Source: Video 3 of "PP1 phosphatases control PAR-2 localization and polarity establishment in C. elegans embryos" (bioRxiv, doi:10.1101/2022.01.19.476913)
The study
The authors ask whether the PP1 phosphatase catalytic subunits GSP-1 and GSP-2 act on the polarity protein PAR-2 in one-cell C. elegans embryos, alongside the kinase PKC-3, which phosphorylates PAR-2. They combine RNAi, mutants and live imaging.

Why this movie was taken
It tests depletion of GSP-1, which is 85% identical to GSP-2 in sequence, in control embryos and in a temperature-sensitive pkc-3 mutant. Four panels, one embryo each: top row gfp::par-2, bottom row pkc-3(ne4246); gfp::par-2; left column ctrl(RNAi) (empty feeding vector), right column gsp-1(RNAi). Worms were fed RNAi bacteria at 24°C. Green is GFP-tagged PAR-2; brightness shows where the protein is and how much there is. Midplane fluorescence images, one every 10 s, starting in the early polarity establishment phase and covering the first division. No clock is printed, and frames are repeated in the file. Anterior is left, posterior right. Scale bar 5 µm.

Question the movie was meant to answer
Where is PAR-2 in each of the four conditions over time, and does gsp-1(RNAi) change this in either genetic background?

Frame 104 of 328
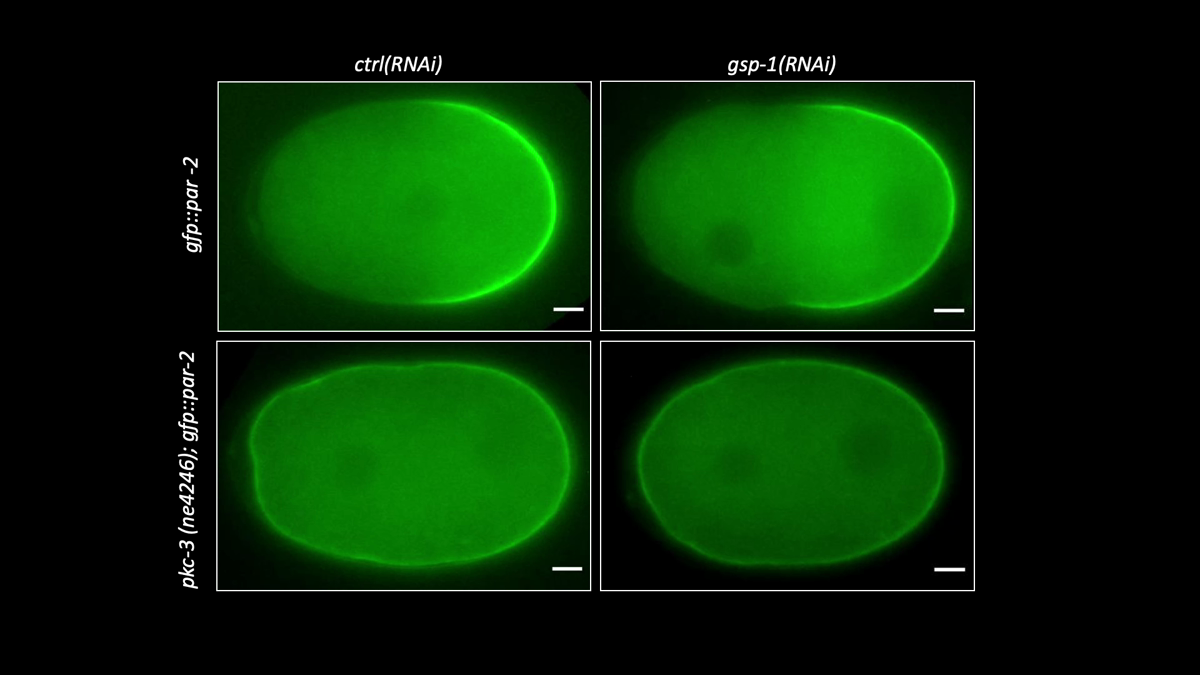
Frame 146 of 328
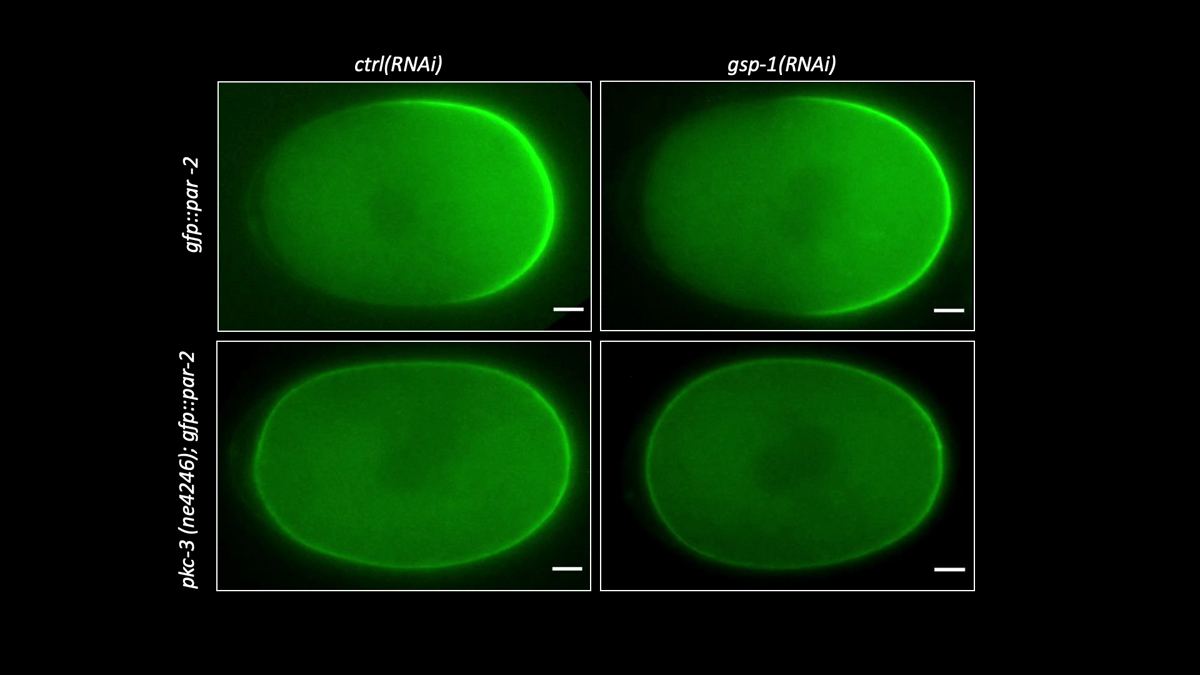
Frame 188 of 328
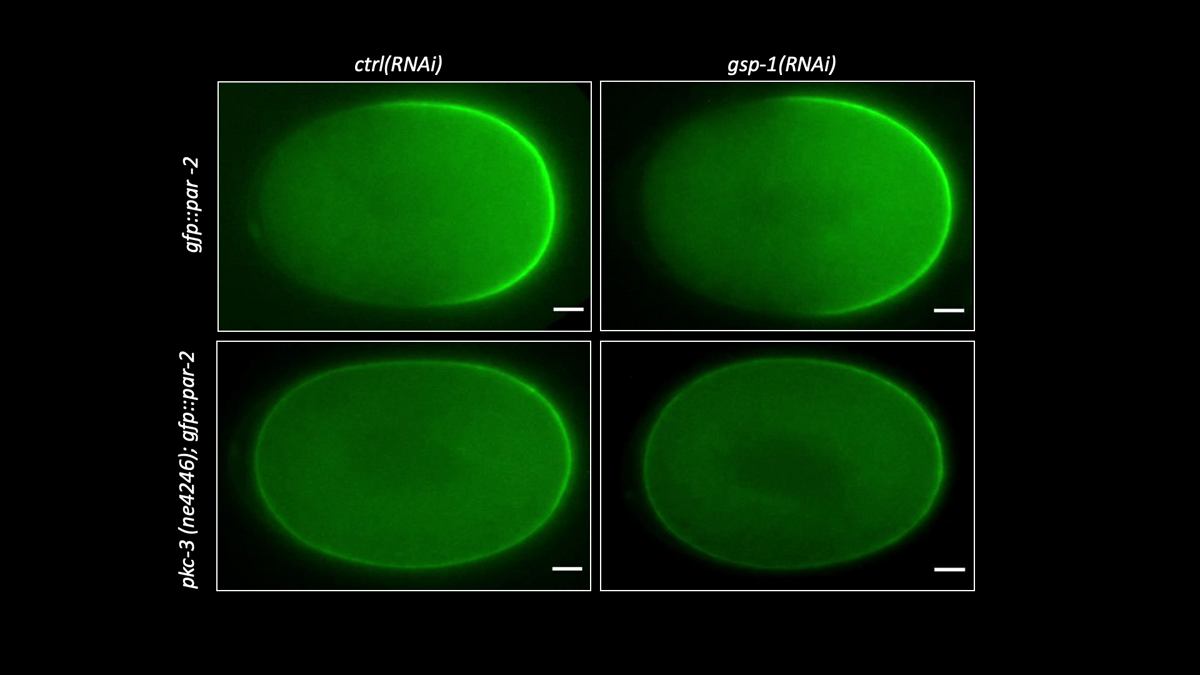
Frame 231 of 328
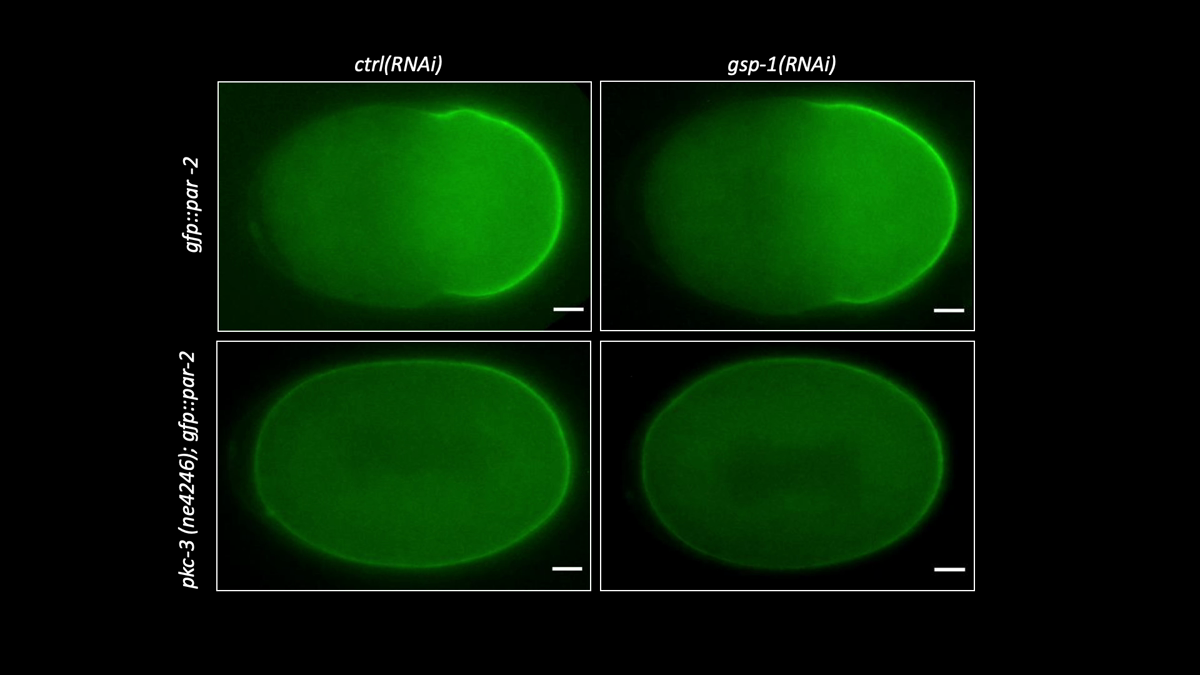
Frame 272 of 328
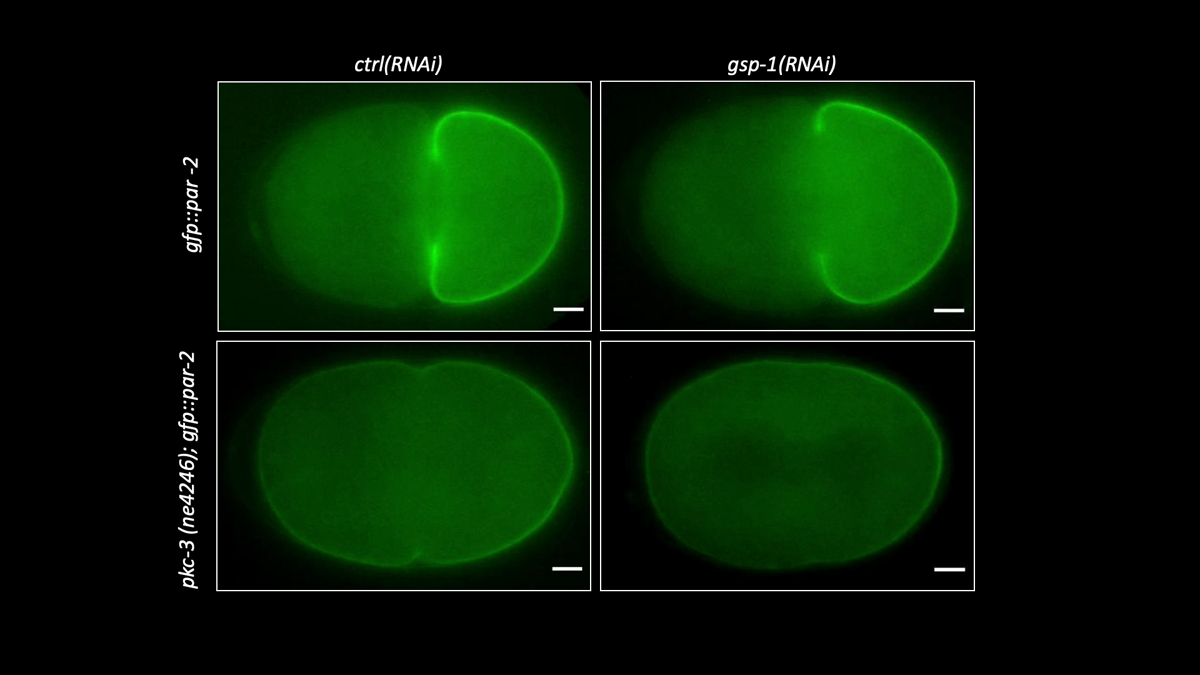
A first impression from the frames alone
PAR-2 becomes posteriorly enriched in pkc-3 mutants without clearing from the anterior. Frames show PAR-2 around the whole membrane from the start. The posterior rim is not stronger at first (in the GSP-1-depleted mutant it begins slightly weaker), but it gains on the anterior rim as the pronuclei meet, reaching about 1.5 times by frame 146 in the earlier measurements, and stays stronger into anaphase. A simple loss of PKC-3 exclusion predicts an even rim. Inference: residual kinase activity, a late centrosome or microtubule cue, or PAR-1-dependent positive feedback adds a graded bias late, after most cortical folding has subsided. GSP-1 loss is not the cause, since both embryos show it. Embryo tilt or focus could contribute.

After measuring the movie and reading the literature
Weak polarity appears late in polarity-kinase mutant embryos
In three of three filmed worm embryos with a crippled polarity kinase, PAR-2 starts out all around the cell edge but, around the time the two parental nuclei meet, builds up at the rear and then fades at the front, so a weak version of the normal pattern appears late.

In normal one-cell worm embryos the kinase PKC-3 keeps PAR-2 off the anterior membrane. The paper uses a temperature-sensitive pkc-3 mutant and describes PAR-2 as uniform at the cortex, with or without GSP-1. The first reader suspected that it does not stay uniform. The pixels agree, in 3 of 3 mutant embryos available: two in Video 3 and one in Video 1. No membrane marker was filmed, and the cause could not be tested.

I located each embryo's edge, measured the membrane signal above nearby cytoplasm, and corrected for bleaching. Rear and front are close at first. Around or after pronuclear meeting the rear gains: at frames 160-185 it is 0.46 against 0.14 at the front (control-fed) and 0.44 against 0.11 (GSP-1-depleted). The Video 1 embryo reaches 0.58 against 0.23 slightly later. From frame 140 to 275 the rear is stronger in every exposure. The front then fades, almost completely in the Video 3 embryos, so 'without clearing' is only true of the earlier part. P1 keeps more PAR-2 than AB in all three.

Some results narrow the claim. One mutant is already mildly rear-heavy at the start, and a clear reversal from front to rear occurs only in Video 1. An embryo with mainly cytoplasmic PAR-2 drifts to +0.10, so geometry could supply up to a third of the effect. One test with a narrow measuring window gave the opposite sign late in the control-fed mutants; it was missing the membrane, and the edge-anchored measure corrects it.

The likeliest cause is leftover kinase activity. Worms were kept at 24°C because most are sterile at 25°C, and the laboratory later called this semi-permissive, with residual activity. Lowering GSP-2 gives a stronger, earlier version in the one embryo filmed. PAR-2 lacking its key phosphorylation site drifts forward and then largely evens out, which does not predict rear enrichment. Kinase recovery on a cooler slide, microtubule loading and feedback remain possible. GSP-1 loss is not required.

The figure for this experiment shows pronuclear meeting, before the bias peaks. The paper's main comparison stands: mutants are far less polarised than wild type, and gsp-1(RNAi) does not rescue their lethality. Incomplete uniformity is already implied in print. What is left is the timing and direction in three embryos, a modest addition. It matters mainly because scoring at one stage can hide partial polarity.

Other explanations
1. Optics or geometry as the whole cause: about 7%. For: no membrane marker, and the class I embryo drifts up to +0.10. Against: 3 of 3 mutants exceed this about threefold, raw posterior excess rises while the cell dims, saturation is nil.
2. Relaxation after anterior flow or folding: about 5% as full cause. It predicts a return to even, not P two to four times A (PMC10238861). It may explain the early anterior weighting in Video 1.
3. Kinase-independent loading by centrosomal microtubules: about 13%. For: the bias is on the sperm side in 3 of 3. Against: it grows after the pronucleus leaves the posterior cortex, and in Video 3 the PAR-2 peak sits at -15 and -28 degrees while the pronucleus was at -3 to -8. This cannot be excluded.
4. PAR-1 or PAR-2 positive feedback alone: about 10%. Compatible as an amplifier of any small bias; no test available here.
5. gsp-1(RNAi) as the cause: excluded as a requirement, since 2 of 2 control-fed mutants show the bias. Whether it changes the size cannot be told from one embryo.

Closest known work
Nearest: PMC11294563 (Bland 2024; opened, passages read). Same: it states that S241A plus pkc-3(RNAi) was needed for reliably uniform PAR-2 in all embryos, so incomplete uniformity is known. Differs: a remark, without a time course, and no ne4246 in the passages read. What is left as new is the timing (late, around pronuclear meeting) and the direction (posterior, carried into P1) in three embryos.
- PMC10238861 (Illukkumbura 2023; passages read): PAR-2(S241A) transiently anterior, then largely evens out. No posterior overshoot described there.
- PMC9391946 (Ng 2022; opened): same strain NWG0124 at restrictive temperature, asymmetry index in Fig. 1E whose values I could not see. A nonzero index there would reduce the novelty further.
- PMC12714725 (SDS-22 paper 2025; passages read): same mutant, 24°C called semi-permissive with residual activity, control PAR-2 around the entire cortex.
- PMC5563072 (Rodriguez 2017; passages read): at 25°C PAR-2 not restricted to the posterior, symmetric partitioning.
- PMC4154684 and PMC3080402: abstracts only.

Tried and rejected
- Narrow fixed-window test: gave P below A late in the two control-fed mutants. The wild-type-like rim sat outside the window (edge depth 8-11 px), so it was replaced by the edge-anchored measure, which also recovers the wild-type cap and the class I lack of a rim.
- First outline-based values and rim half-widths: superseded for size; late half-widths from a check in Video 3 and Video 1 ctrl are unreliable, so focus equality is supported only by a check.
- Angular harmonic divided by mean excess is unstable near zero.
- First crop misplaced, replaced.
- Automatic pronucleus finding failed in Video 1.
- Claim of a front-to-rear reversal in two or three embryos: narrowed to 1 of 3.
- Searches for late PAR-2 recovery in pkc-3(ne4246) found none; two on cleavage-furrow flows returned nothing relevant.

